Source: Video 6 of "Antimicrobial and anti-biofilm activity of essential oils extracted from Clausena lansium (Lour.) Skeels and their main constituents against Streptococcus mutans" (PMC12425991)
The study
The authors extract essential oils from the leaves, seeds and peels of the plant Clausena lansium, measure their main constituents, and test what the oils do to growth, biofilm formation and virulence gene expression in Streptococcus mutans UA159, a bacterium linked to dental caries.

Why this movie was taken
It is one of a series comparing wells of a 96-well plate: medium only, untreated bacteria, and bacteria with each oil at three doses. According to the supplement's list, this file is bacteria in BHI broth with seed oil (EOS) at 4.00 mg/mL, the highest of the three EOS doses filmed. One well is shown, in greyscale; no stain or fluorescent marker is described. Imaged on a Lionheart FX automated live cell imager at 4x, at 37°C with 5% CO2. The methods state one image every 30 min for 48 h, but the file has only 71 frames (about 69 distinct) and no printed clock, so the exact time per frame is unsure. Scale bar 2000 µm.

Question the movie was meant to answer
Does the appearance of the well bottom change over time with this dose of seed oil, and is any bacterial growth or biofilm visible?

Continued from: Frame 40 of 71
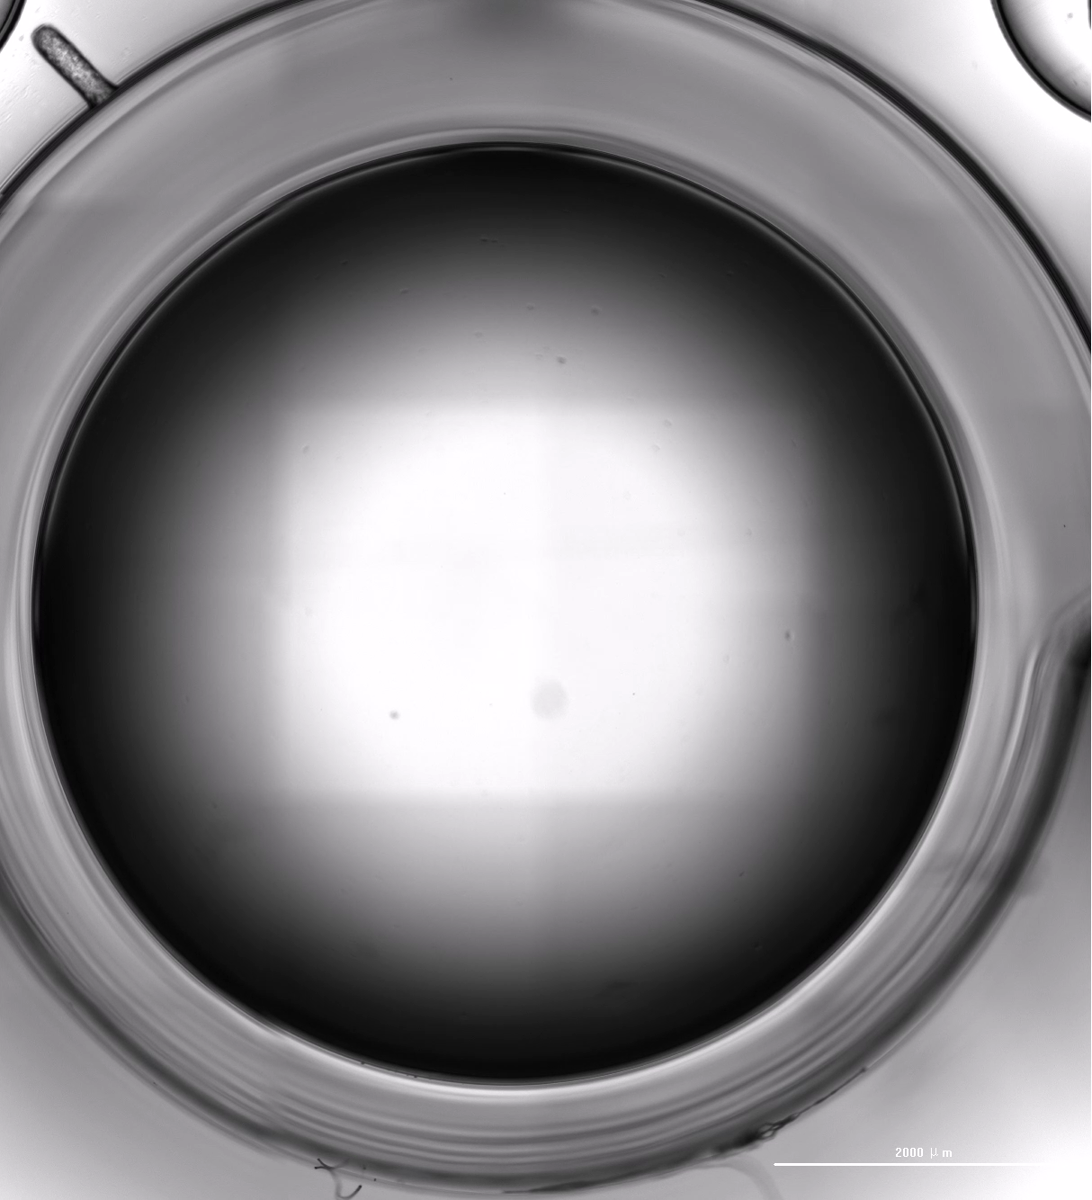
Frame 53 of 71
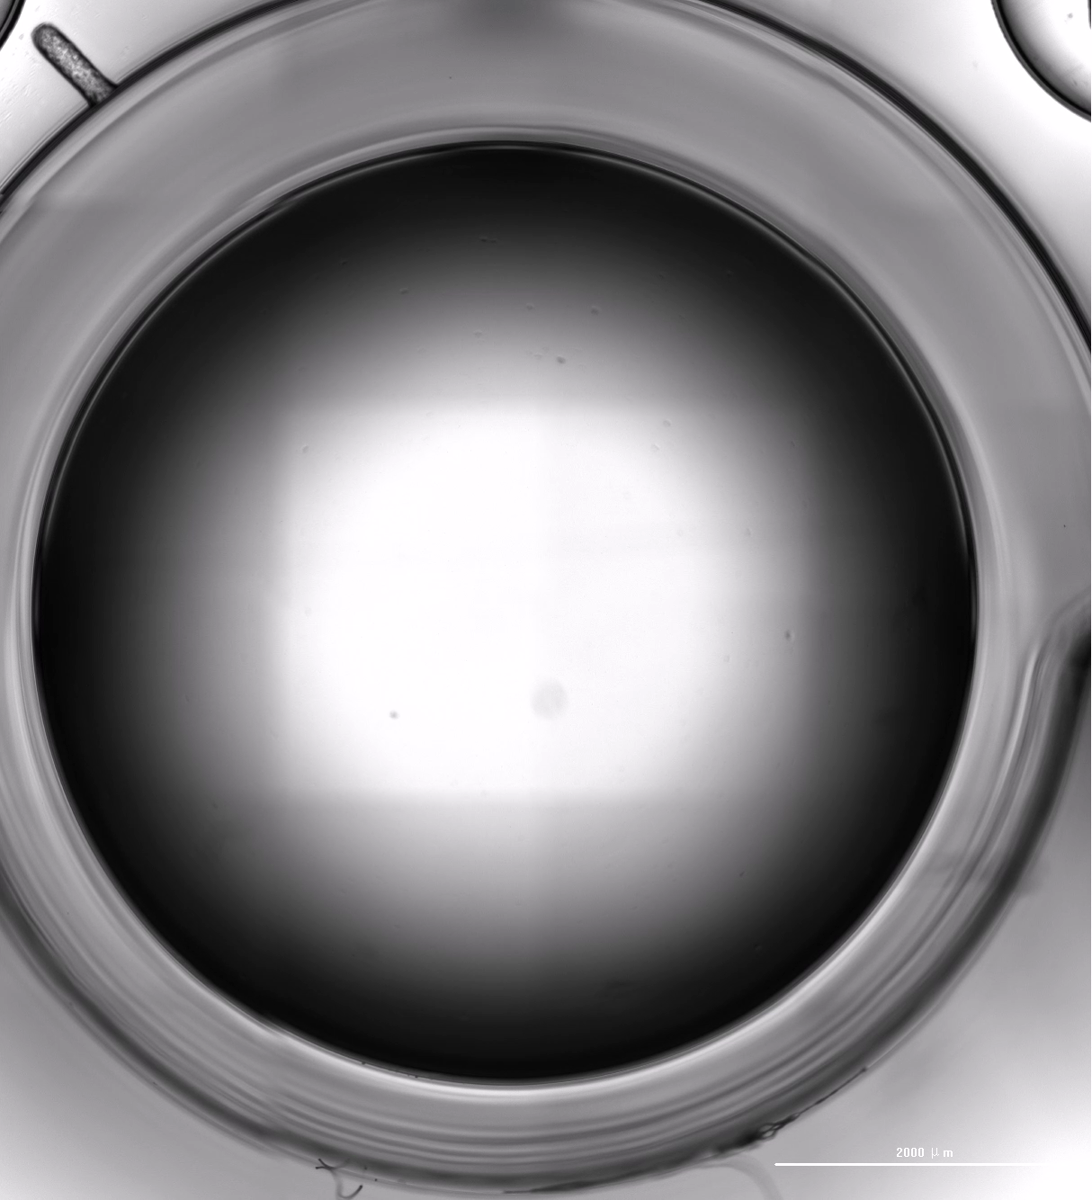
The bacteria still show no visible microcolonies or biofilm at probably 26 to 36 hours. The established specks keep their positions and sizes, and the pinpoint dots in the bright centre at the last note are gone, so those were not chains that had gripped the plastic and begun to divide. In the 1.00 mg/mL seed oil well, regrowth has by now spread over much of the floor, while here the fine specks remain distinct on clear plastic.

The outer shading has again moved slightly inward as a smooth band. The well with medium alone, which has neither bacteria nor oil, shows the same kind of advance, so growth is not needed to explain it; the meniscus curving more as the broth slowly evaporates is a likely cause.

Continued restraint means no regrowth large enough to see, whether the oil killed most cells or holds survivors in stasis. Surviving cells might now be running down their reserves, with little energy left to repair membranes, but only plating or a viability stain would show that.

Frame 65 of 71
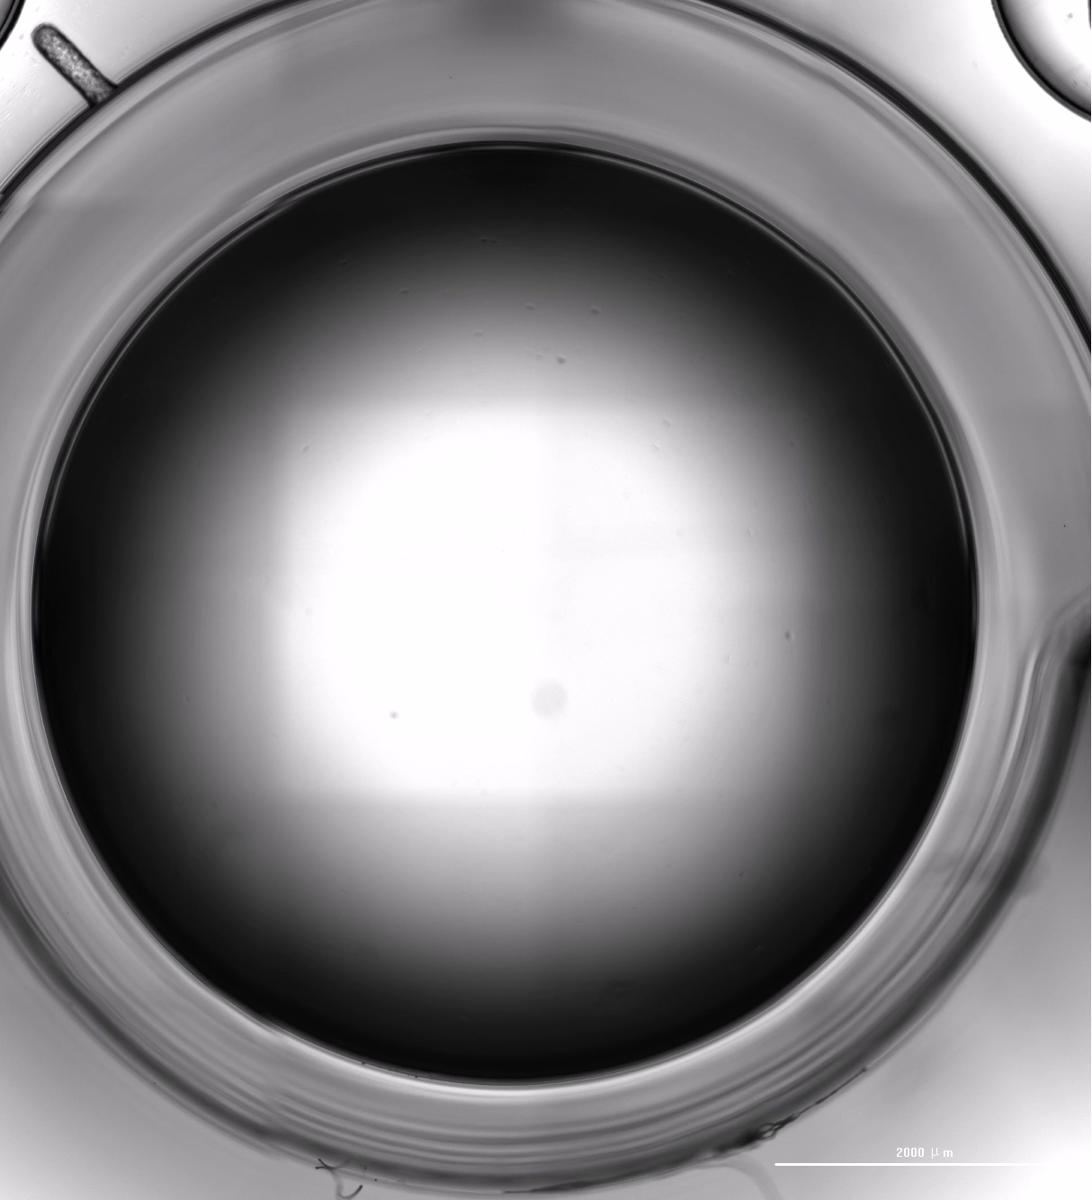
The bacteria still show no visible microcolonies or biofilm at probably 32 to 44 hours, so no surviving population has regrown enough to see. The established specks have kept their places and sizes, as inert material or non-growing clumps would, and no new ones have gathered around them.

The comparison with the 2.00 mg/mL seed oil well now becomes useful: a few dark clumps have recently appeared there and are enlarging, so late escape is possible at half this dose. At 4.00 mg/mL none has begun, which fits fewer survivors, more remaining oil, or both.

The shading at the edge has moved inward a little more, without any texture. The untreated culture clouded quickly and then stayed dark, unlike this slow, smooth drift, which the medium-only well shares. Strong restraint by the seed oil is therefore the best explanation for the bare floor: the untreated well shows that the bacteria can grow in this setup. Only recovery in oil-free medium would separate killing from stasis.

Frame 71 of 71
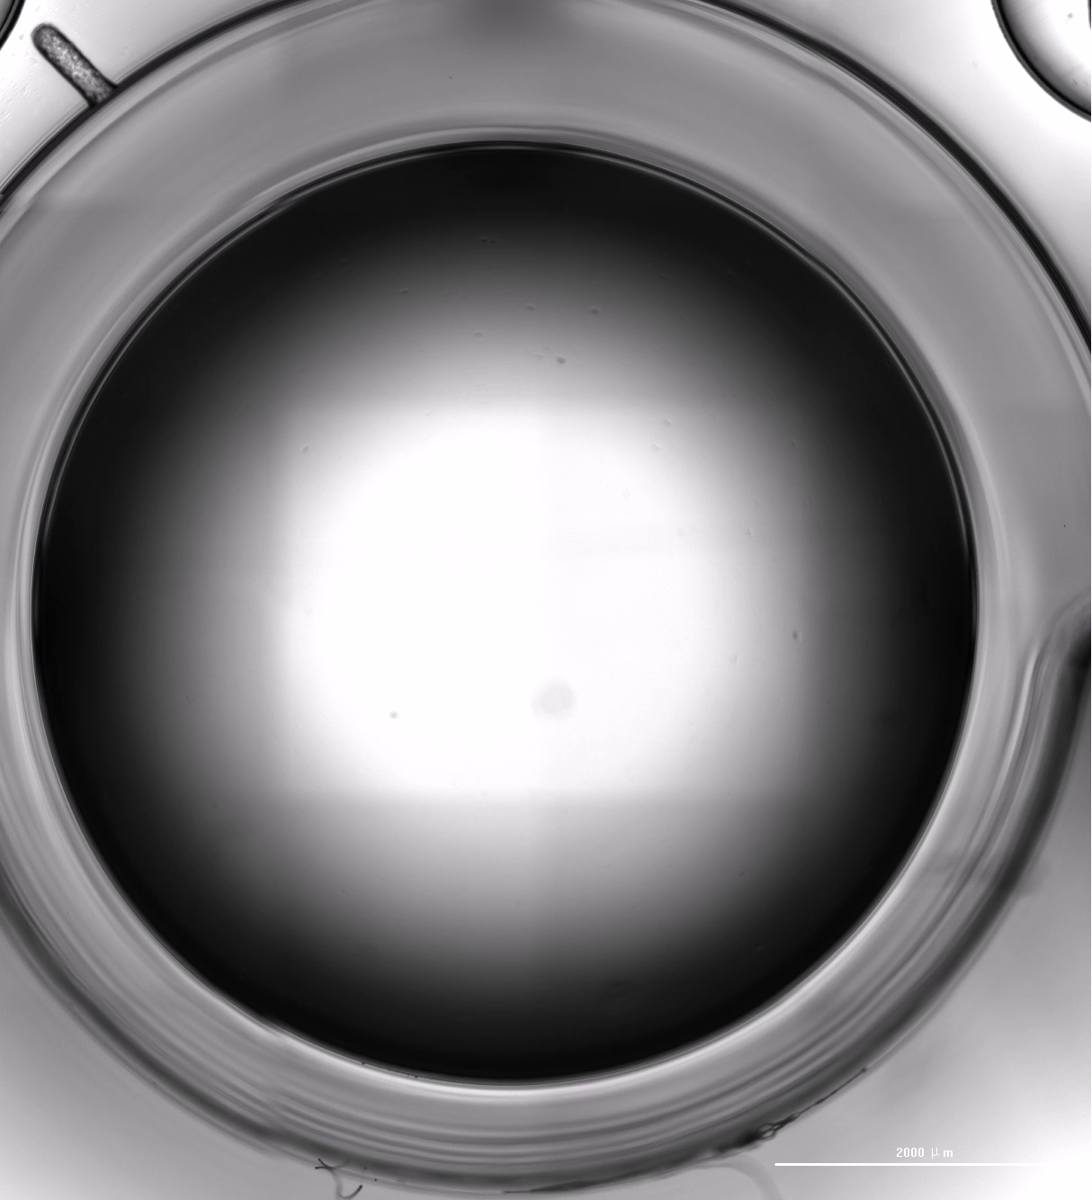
The bacteria end the movie, at probably 35 to 48 hours, without any visible microcolonies or biofilm. The established specks have neither enlarged nor branched into clusters. A few of them and the round spot shifted slightly together while others stayed put, which fits a small misplacement of one image tile, not growth or detachment. The edge shading crept inward only very slightly further.

The seed oil has therefore kept *S. mutans* from building enough biomass to see throughout the recording, in a setup where untreated cells turned the well opaque and where clumps were growing late at 2.00 mg/mL. Blocked division would be enough to explain the bare floor, because too few cells would be present to carpet it. A separate effect on adhesins or glucan synthesis could add to this, but the movie gives no evidence of one. Membrane damage by hydrophobic constituents remains a plausible but untested mechanism. The study's supplement labels this dose the minimum bactericidal concentration, so many cells are probably dead, but this well by itself leaves open whether they are dead, dormant or dispersed below detection.

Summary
*Streptococcus mutans* UA159 normally grows in chains, ferments sugar to acid and settles on surfaces; sucrose lets it build sticky glucans, but none is mentioned here. In this well, with 4.00 mg/mL seed oil, the bacteria built nothing visible. The untreated well of the series, which starts just as clear, carries hundreds of spots by frames 3 to 4 (about 1 to 2 h), clouds from then on and is almost opaque by frame 16, so restraint by the oil shows early. Over frames 1 to 16 (to probably 7 to 10 h) this well instead brightened and its drifting specks thinned out, probably as an oil haze dispersed. A small set of fixed specks was then distinct, and these neither enlarged nor merged through frames 29 (14 to 19 h), 53 (26 to 36 h) and 71 (35 to 48 h). The smooth inward spread of the edge shading also occurs in medium alone. Division was therefore blocked or strongly slowed. Membrane damage by hydrophobic oil constituents, shown for another plant oil on this species [PMC10494717], is a plausible cause, but this movie doesn't test it.

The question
The well bottom changes little, and no bacterial growth or biofilm is visible at this dose. Frames 29, 53 and 71 show this best, because the same specks remain separate on a smooth floor long after the untreated well has gone dark. The fixed specks are probably settled oil, precipitate or non-growing clumps. The movie answers the question of visible growth clearly when set beside the untreated and medium-only wells. Thin films, dispersed cells or faint turbidity could still escape detection at 4x, especially in the nearly saturated centre, and each condition is one well. The supplement labels this dose the minimum bactericidal concentration, but separating killing from stasis still requires a recovery test.

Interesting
1. Escape depends on dose. Dark, growing clumps appear around frames 27 to 29 at 1.00 mg/mL and around frames 57 to 61 at 2.00 mg/mL, but never here. Fewer survivors or longer-lasting oil could delay regrowth, and a much longer recording might still show it at 4.00 mg/mL. I am confident of the order, not of the cause. Plating samples over time on oil-free agar, while measuring remaining oil, would separate these.

2. The highest dose starts with the cleanest floor of the three seed oil wells: dozens of specks, against many hundreds at 1.00 and 2.00 mg/mL. If specks were simply undissolved oil, this well should have the most. Oil could have floated up or been dispersed differently, or the granules at lower doses could include cells, so the dose actually reaching the cells is uncertain. The counts are clear; the explanation is a guess. Oil-only wells at each dose, with DNA and lipid stains, would tell.

3. The edge shading advances gradually, without a growth burst. Medium alone shows an advance of similar size, roughly 0.1 to 0.2 mm over the recording, so neither bacteria nor oil is required; evaporation reshaping the meniscus is likely. The extra early brightening is particular to this well when compared with medium alone, and fits oil haze clearing. Confidence is moderate. Optical density and volume measurements, with an oil-only well, would test this.

